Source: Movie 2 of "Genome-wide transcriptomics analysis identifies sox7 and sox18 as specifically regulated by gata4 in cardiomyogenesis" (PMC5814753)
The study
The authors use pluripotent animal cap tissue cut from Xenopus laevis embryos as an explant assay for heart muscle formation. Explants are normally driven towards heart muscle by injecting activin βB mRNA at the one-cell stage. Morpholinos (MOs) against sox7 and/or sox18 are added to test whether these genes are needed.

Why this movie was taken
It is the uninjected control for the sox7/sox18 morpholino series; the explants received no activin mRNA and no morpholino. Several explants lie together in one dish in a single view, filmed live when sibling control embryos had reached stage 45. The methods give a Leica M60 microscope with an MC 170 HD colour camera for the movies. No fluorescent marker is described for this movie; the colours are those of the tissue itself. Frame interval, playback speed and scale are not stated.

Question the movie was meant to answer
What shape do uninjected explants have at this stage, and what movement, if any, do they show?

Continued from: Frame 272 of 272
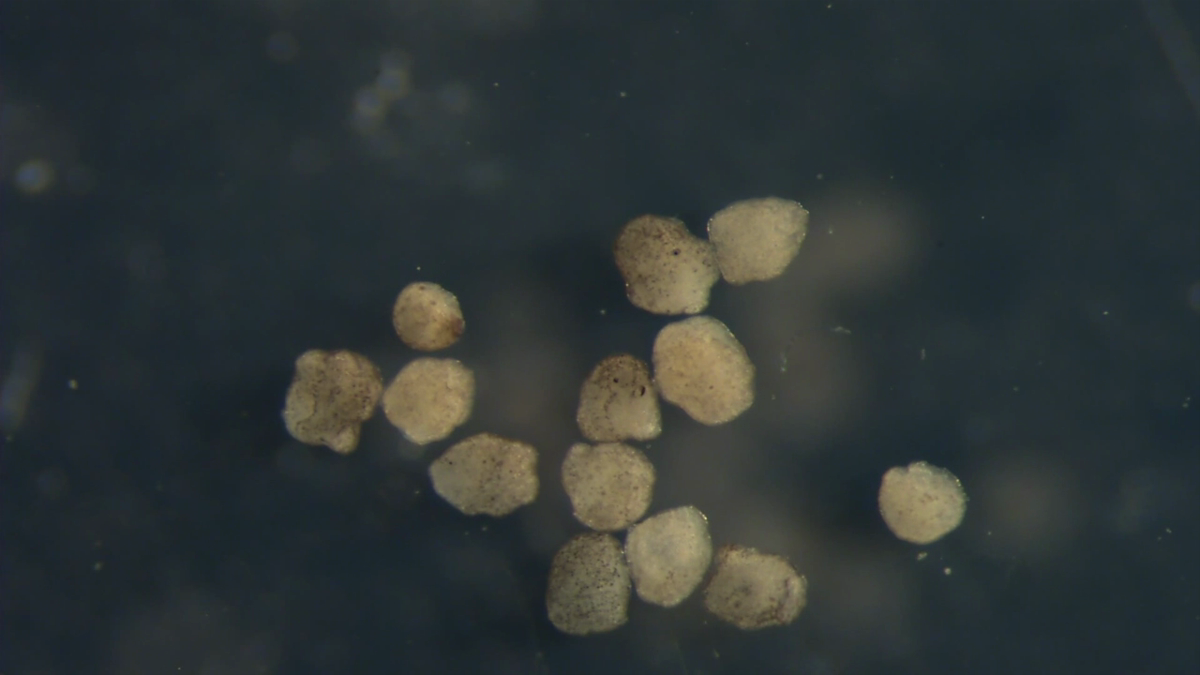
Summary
Animal caps are pluripotent until signals assign them a fate. Activin can steer them through mesendoderm to heart muscle; these thirteen caps received none. In other work, untreated caps form atypical epidermis [PMC8282838], and cultured caps become self-moving bodies driven by multiciliated cells [PMC13185861]. That fits here, though cilia and tissue identity were not shown. Real time is unknown, so times are frame numbers.

At frame 1 the caps are compact, rounded bodies. By frame 68 several glide and turn in different directions, probably pushed by unevenly distributed cilia. The outermost cap turns about 175 degrees by frame 136 and docks against its pale neighbour, which it turns the opposite way as it arrives. From about frame 155 the two rotate slowly as one rigid unit to the end. The speckled cap and small pale cap travel in contact, turning in opposite senses, and part near frame 200. The speckled cap then docks and stops turning but slides on, while the small pale one keeps gliding and turning alone. The pale cap below the smallest one reverses its turn after leaving its neighbours, near frame 155. No boundary between touching caps visibly disappears.

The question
Uninjected caps are compact, rounded to oval masses with lumpy or notched rims. None elongates or shows an obvious fluid-filled chamber or heart-like tube; frames 1 and 272 show this clearly. The activin explants of Movie 3 are instead elongated, lobed and partly translucent, and hardly change place. The caps here move as whole bodies, drifting and turning slowly and individually, as frames 1, 68, 166 and 235 show, while most background specks stay put. Twelve of the thirteen also end up shifted to some degree toward the same side, so a shared flow or sloping dish may add to their own motion.

No cap visibly shortens and recovers. The beating explant of Movie 1 repeats about every 27 frames, so this movie would hold about ten such beats if recorded alike. Across all frames, twelve caps show no regular cycle of expansion and shortening at a level where a rhythmic 1% size change would stand out; the thirteenth rolled too much for this test. Regular whole-cap beating is therefore unlikely, but a single twitch or a very small beating patch could be missed. The movie cannot show what drives the motion.

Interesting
First, caps of apparently similar origin differ greatly in movement: the leftmost creeps less than half its width and turns about 36 degrees, while the small pale and outermost caps each turn more than 220. This could reflect different numbers or alignment of multiciliated cells, or drag on the dish. A few loose specks drift outward on different sides of the group, and one is swept ahead of the small pale cap, so the water does move; that fits ciliary pumping but does not prove it. Acetylated tubulin staining of tracked caps, bead-flow imaging and blocking multiciliated cell formation would test it.

Second, contact redirects motion. The small pale cap keeps turning after losing its partner, which suggests its own torque, yet the speckled cap stops turning when it docks and another pale cap reverses its spin after leaving its neighbours. So some turning is probably borrowed, by friction or flow. I am moderately sure; rolling in depth could mimic part of the reversal. Filming each cap alone, then paired, would separate the two.

Third, touching caps do not all behave alike. Some slide and part, although freshly cut caps readily heal together, while the outermost cap and its neighbour lock and turn together. Sealed epidermis or mucus may limit adhesion in the first case, and mucus, friction or early adhesion may cause the second. The difference is clear, the explanation tentative. Gently pulling locked pairs apart, and pairing intact and freshly wounded caps with or without mucus removal, would test it.

